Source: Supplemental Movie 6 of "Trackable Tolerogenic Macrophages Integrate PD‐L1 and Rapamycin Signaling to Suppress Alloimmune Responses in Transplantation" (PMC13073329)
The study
The authors modify cells of the mouse macrophage line RAW264.7. They use IFN-γ to induce PD-L1, add azide sugars to the cell surface as a tag, and let the cells take up rapamycin-loaded PLGA nanoparticles about 230 nm across. They then test the cells in culture and in mice with skin grafts.

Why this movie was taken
The movie has no descriptive caption and the text does not cite it by number. It probably belongs to the live imaging of nanoparticle-loaded macrophages with or without LPS, a bacterial product used to mimic inflammation. The frames are labelled "Untreated", probably meaning no LPS, but this is not certain, nor is it certain that these cells carry nanoparticles. Single panel, greyscale transmitted-light image, no fluorescent marker visible. A fixed red circle marks a region; its purpose is not explained. Scale bar 20 µm (a second bar reads 29.2 µm). 50 frames; frame interval not given.

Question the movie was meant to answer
Probably, how do the macrophages and their contents behave over time without stimulation?

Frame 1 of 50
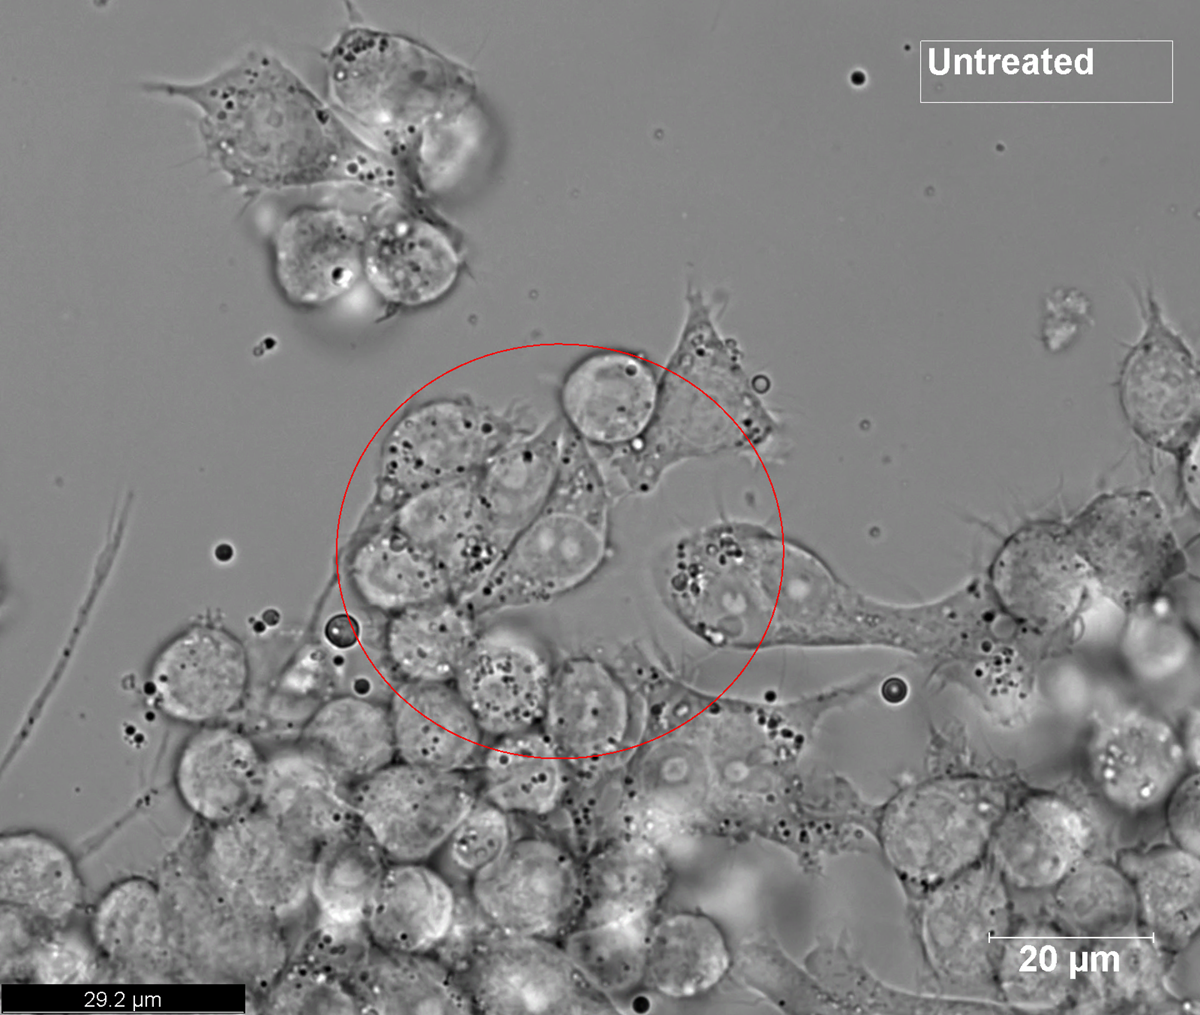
These RAW264.7 macrophages are adherent phagocytes. Their actin cortex pushes out filopodia and ruffles to probe and grip the surface, and cargo they engulf is normally carried inward along microtubules, toward lysosomes that gather near the nucleus. RAW264.7 cells readily take up PLGA particles of about 300 nm (PMC10869321), so loaded cells should hold the cargo in such compartments. The movie probably asks how cells and contents behave without LPS, as the baseline for an inflammatory response.

At the start the population looks alive and mostly resting. Many cells are round, about 12 µm across, and packed in clusters, as RAW264.7 cells typically grow. A minority have spread, with tapered processes, fine filopodia and ragged lamellar edges. In the flattened cells the nuclei show clear nucleoli. One elongated body near the circle's edge holds two nuclei, so it is either binucleate or two overlapping cells.

Many cells hold clustered refractile granules roughly 1 µm wide, beside the nucleus or out in the processes. These are too large to be single 230 nm particles. In the fluorescence recording of this same field (Movie 5) many of them fluoresce, as do the free spheres, up to about 4 µm across, lying between cells. Dye-labelled particle material gathered in vesicles or clumped outside is therefore likely, though the dye is not named. Some granules stay dark there and may be lipid droplets or unloaded vesicles.

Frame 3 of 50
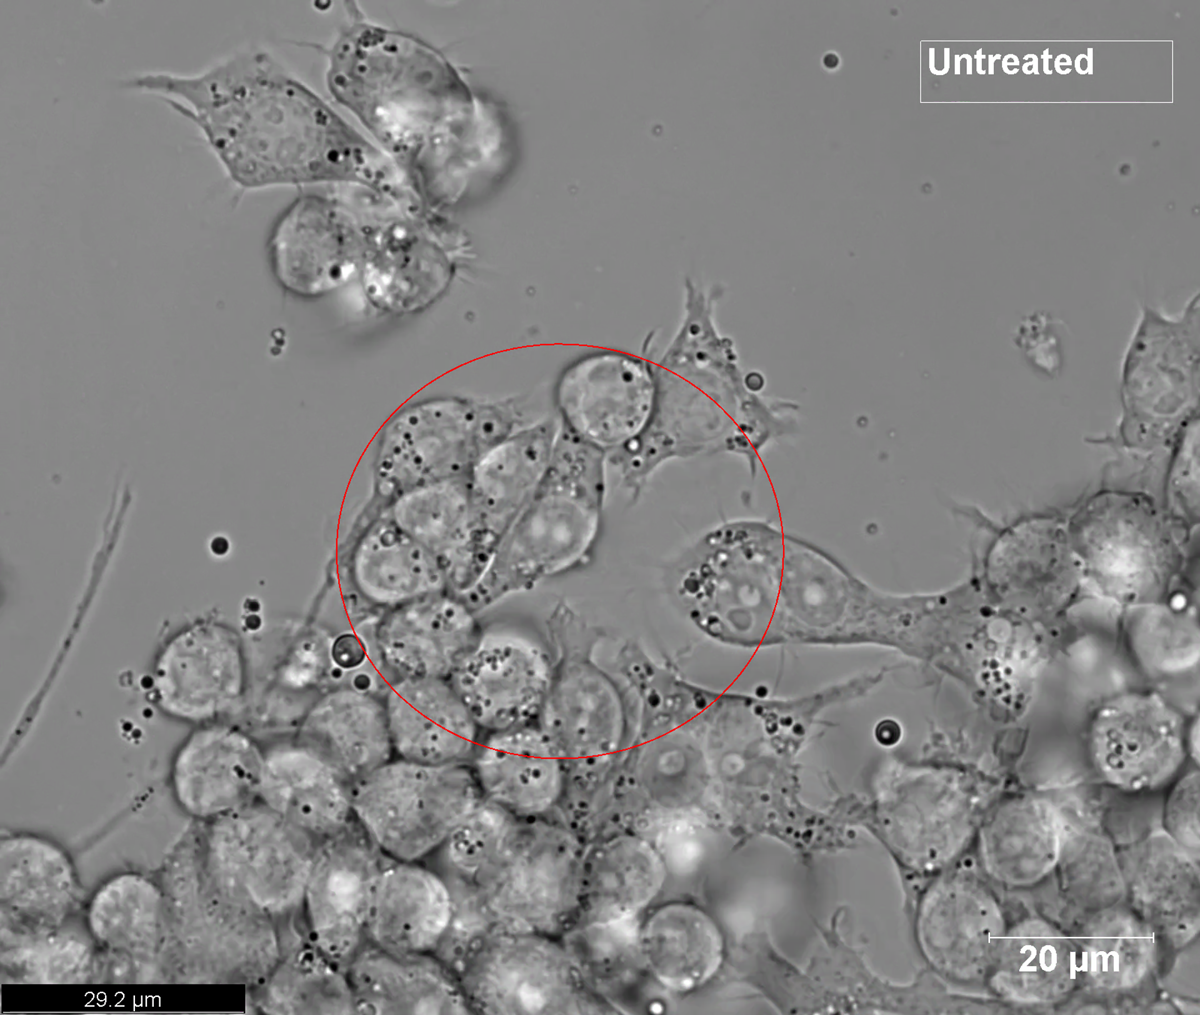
The macrophages stay anchored but keep remodelling their edges, as expected of probing phagocytes at rest. In the isolated group, one round cell becomes ruffled and puts out fine filopodia. Inside the circle, a cell facing open ground extends a ragged new protrusion, and the tapered cell at the field's edge broadens and gains pointed corners. Actin assembly balanced by myosin-driven retraction probably underlies this: shapes change while most neighbours keep their places.

The elongated body makes a small shift along its axis: its blunt end draws in by about 2 µm and both nuclei move a similar distance toward the far foot, still side by side, with granules bunched along the retreating margin. Elsewhere the granules shuffle within their cells yet remain clustered. Such confined movement fits vesicles held by the cytoskeleton, with no clear release. In a round cell farther along, granules switch from bright to dark, probably through focus rather than altered cargo.

Free spheres shift by up to about 5 µm, in different directions, but I see no engulfment.

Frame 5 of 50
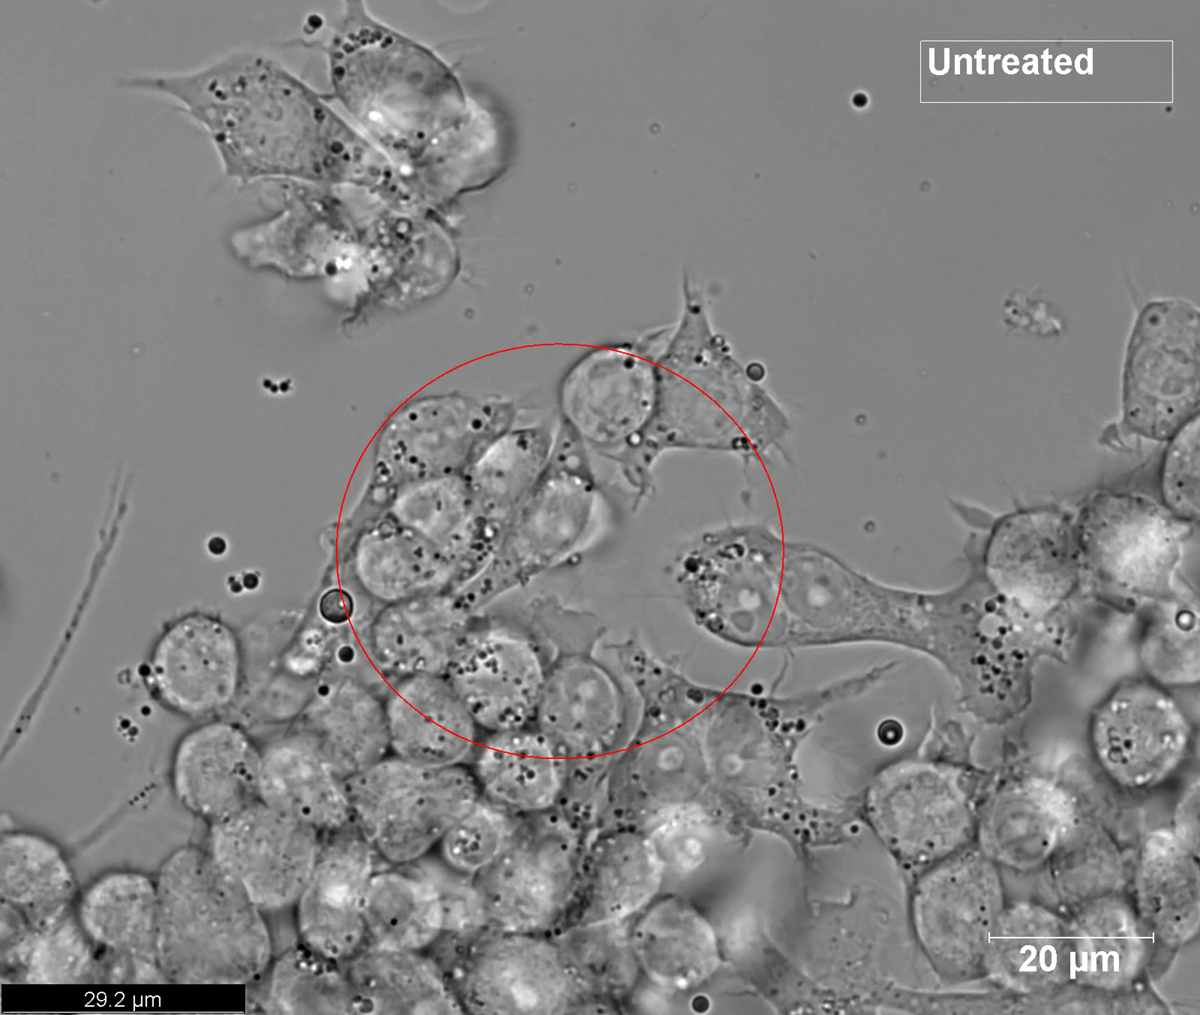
The resting macrophages keep trading one shape for another, and spreading can come in bursts. In the isolated group, a cell that is still round midway through the interval then flattens into a lobed, ragged sheet over open substrate. Branched actin probably drives this as cortical tension relaxes. Retraction occurs elsewhere: the cell at the field's edge loses its pointed corners, and the triangular cell beside the circle shortens its outer filopodia.

The granule-rich foot at the far end of the two-nucleus body first reaches as a narrow process toward the cells beyond, then shortens and broadens into a fan. Its roughly 1 µm granules shift with the foot and stay beside a pale vacuole, so they are probably held in its cytoplasm, with no visible discharge.

A large free sphere moves about 6 µm along the cluster's margin, mostly late in the interval. It may be tugged by an adhering cell edge or simply drifting, but it remains outside, with no engulfment seen.

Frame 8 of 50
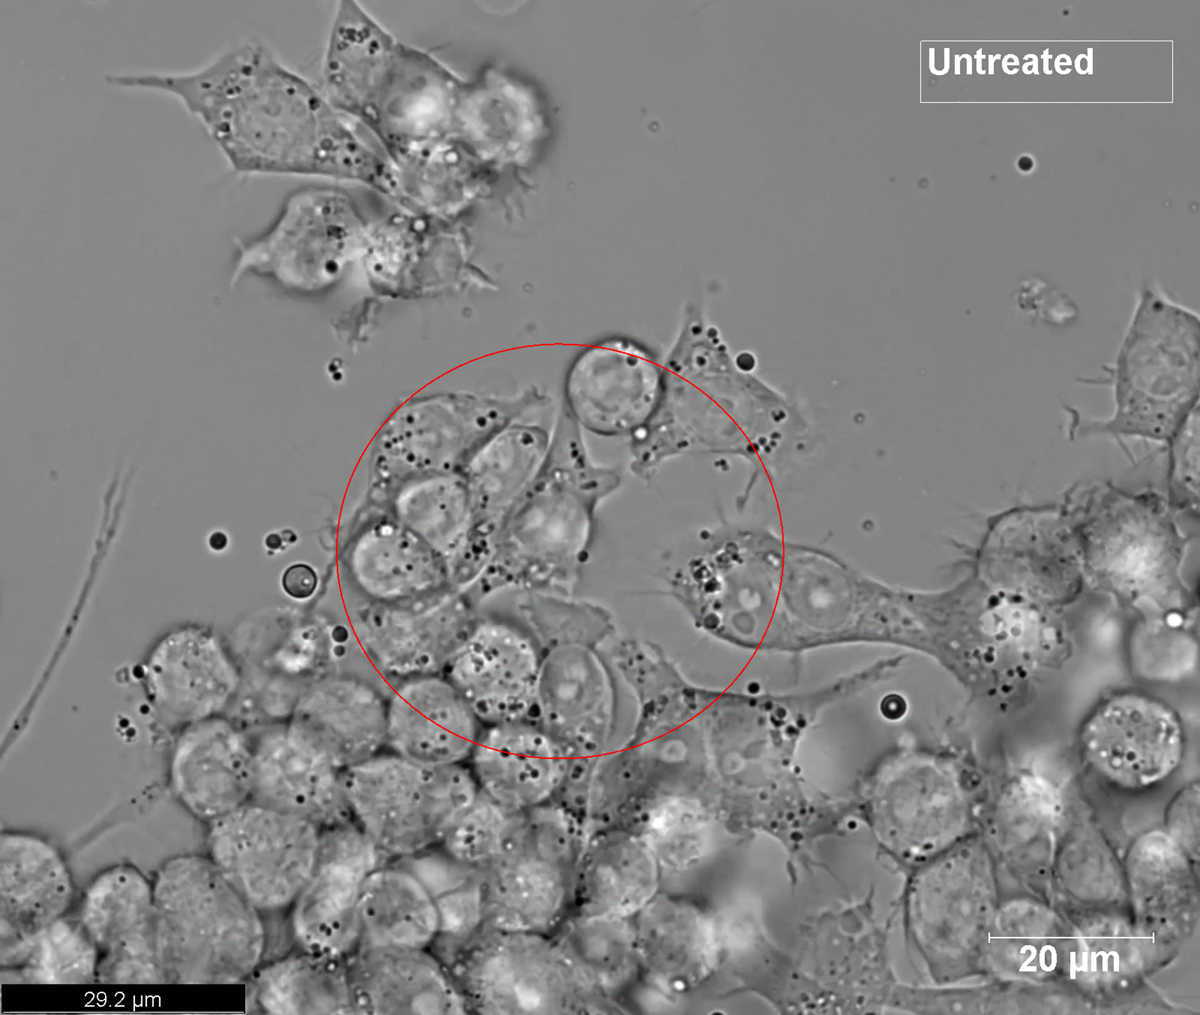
The macrophages' spreading proves reversible, as expected of phagocytes that probe without settling on a direction. In the isolated group, the cell that had just flattened draws in its lobed sheet and thickens into a dome, then by the end sends out a pointed process. Actomyosin contraction probably overtakes branched-actin growth before firm adhesions form. The neighbour at the group's outer margin rounds outward and becomes ruffled.

Inside the circle, the cell facing open ground first rounds its edge, then late on pushes out a pointed protrusion. Several granules now line its narrow upper process, where few were visible before. They may have been carried outward on microtubules or moved with the cytoplasm. The round cell at the circle's top rim becomes more sharply spherical, which could be weaker adhesion or early mitotic rounding, though no chromosomes are visible.

The large free sphere moves about 5 µm away from the cluster, and a smaller one travels roughly 20 µm through open medium, favouring drift over capture.

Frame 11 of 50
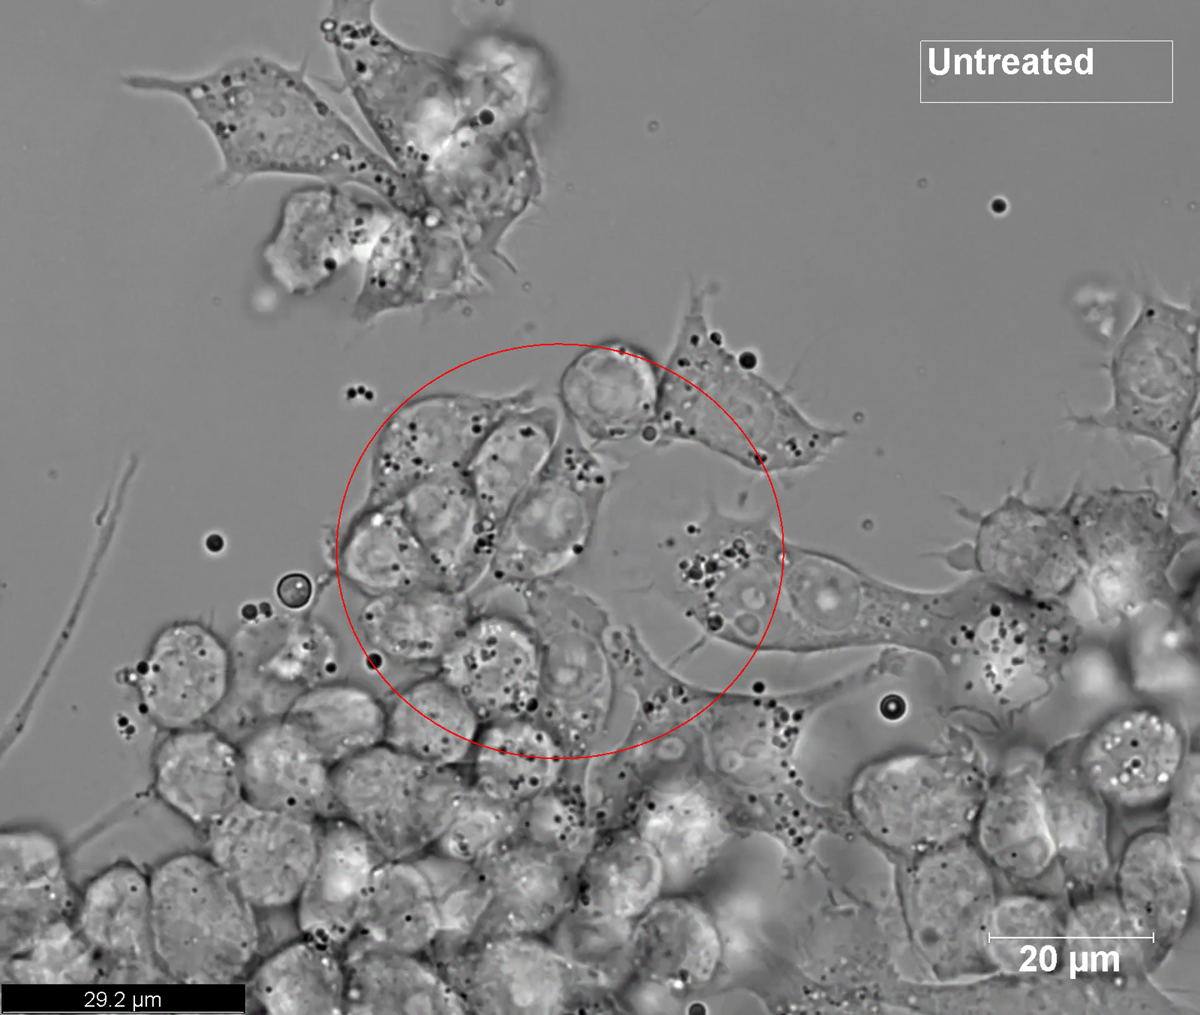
The macrophages keep cycling between extension and retraction. In the isolated group, a central, granule-bearing cell rounds into a dome by frame 9, then flattens over the last two frames into a broad sheet with a pointed corner, so its rounding was not lasting detachment. Meanwhile the lower cell that had sent out a pointed process loses it, swells there into a smooth lobe, then draws in, leaving a small blurred body just beyond its edge. A lobe this smooth and brief suggests a pressure-driven bleb; I cannot tell whether the body was shed or is still joined out of focus. The cell outside the circle's upper rim withdraws its ragged feet and becomes a smooth spindle, probably as actomyosin tension pulls between its remaining adhesions.

The round cell at the circle's rim stays round without dividing, and its outline softens, weakening the case for mitosis without excluding it. At the far foot of the two-nucleus body, granules regroup around the vacuole and the trailing ones are drawn inward, with no visible discharge.

One free sphere moves steadily about 5 µm along the main cluster to a junction between cells. Surface binding and membrane traction could cause this, but drift remains possible and no phagocytic cup is visible.

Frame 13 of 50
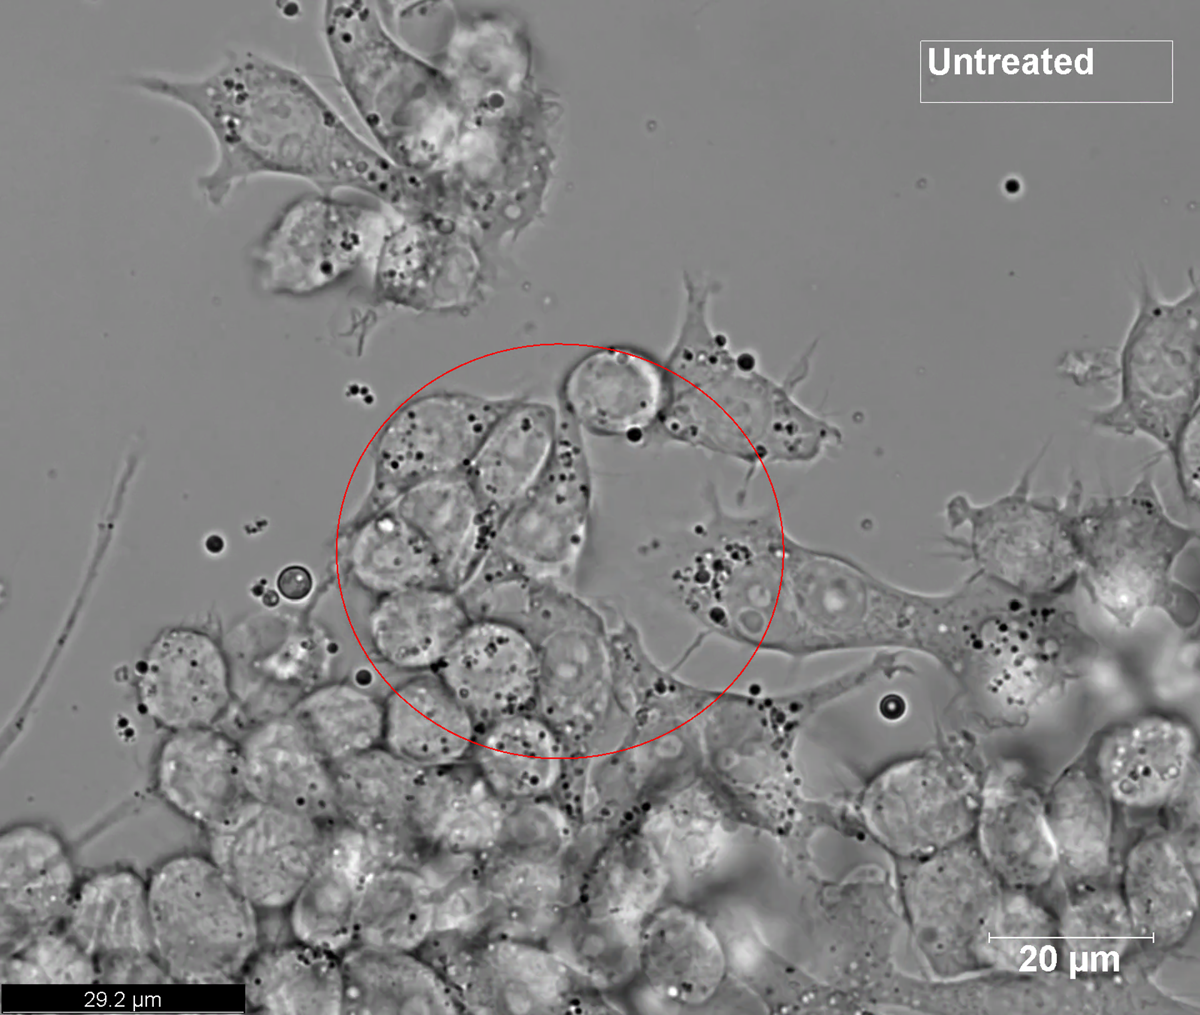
The macrophages are losing and rebuilding their adhesions, and one retraction may have left material behind. In the isolated group, the lower cell gathers its ragged, spread base into a compact mound. By the end, a small branched scrap lies on the substrate where its ragged foot had been. This could be a retraction-fibre remnant, torn off when contraction outpaced adhesion release. A blurred cell body wedged between the two lower cells, above focus, could instead own it as a still-attached foot; settled debris is also possible. The broad sheet beside it also loses its pointed corner but keeps an edge fringed with filopodia.

The spindle cell near the circle's upper rim sprouts thin filopodia again, so its smooth phase was temporary. Beside the far foot, a ruffled cell extends a knobbed process while the two-nucleus body keeps its granules bunched at its blunt end. The round cell at the rim sharpens again without dividing.

A free sphere in open medium moves about 7 µm, then about 9 µm largely back, which favours drift. The one at the cluster's junction remains outside, with no phagocytic cup visible.

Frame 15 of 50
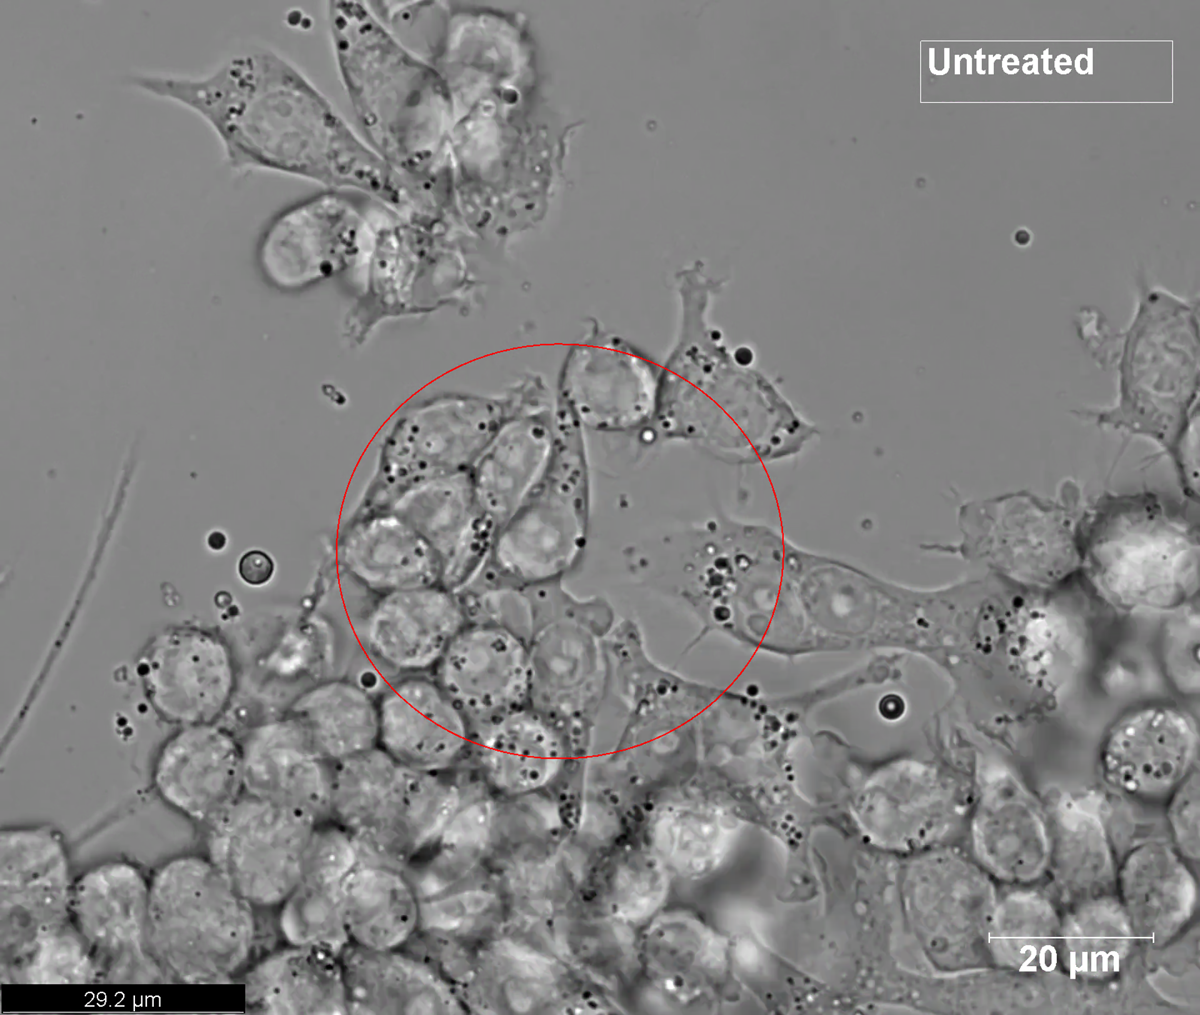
The macrophages keep swapping between domed and spread states, with neighbours moving in opposite directions, which fits locally controlled contraction and adhesion rather than a shared stimulus. The round cell at the circle's top rim flattens and grows a pointed edge, making mitotic rounding unlikely. Beyond the two-nucleus body, an angular, ruffled cell instead gathers into a smooth dome, mostly late, probably as cortical tension overcomes its adhesions. Below it, an oval cell becomes a teardrop pointing into the gap.

In the isolated group, the mound-shaped cell first sends a ragged sheet over the supposed scrap, then extends a process there. The scrap was therefore perhaps a still-tethered retraction fibre rather than torn-off material, and an attached remnant could guide re-spreading.

The two-nucleus body's granules stay clustered at both ends, with no visible discharge. The large free sphere drifts another 5 µm from the cluster, while the junction sphere remains outside.

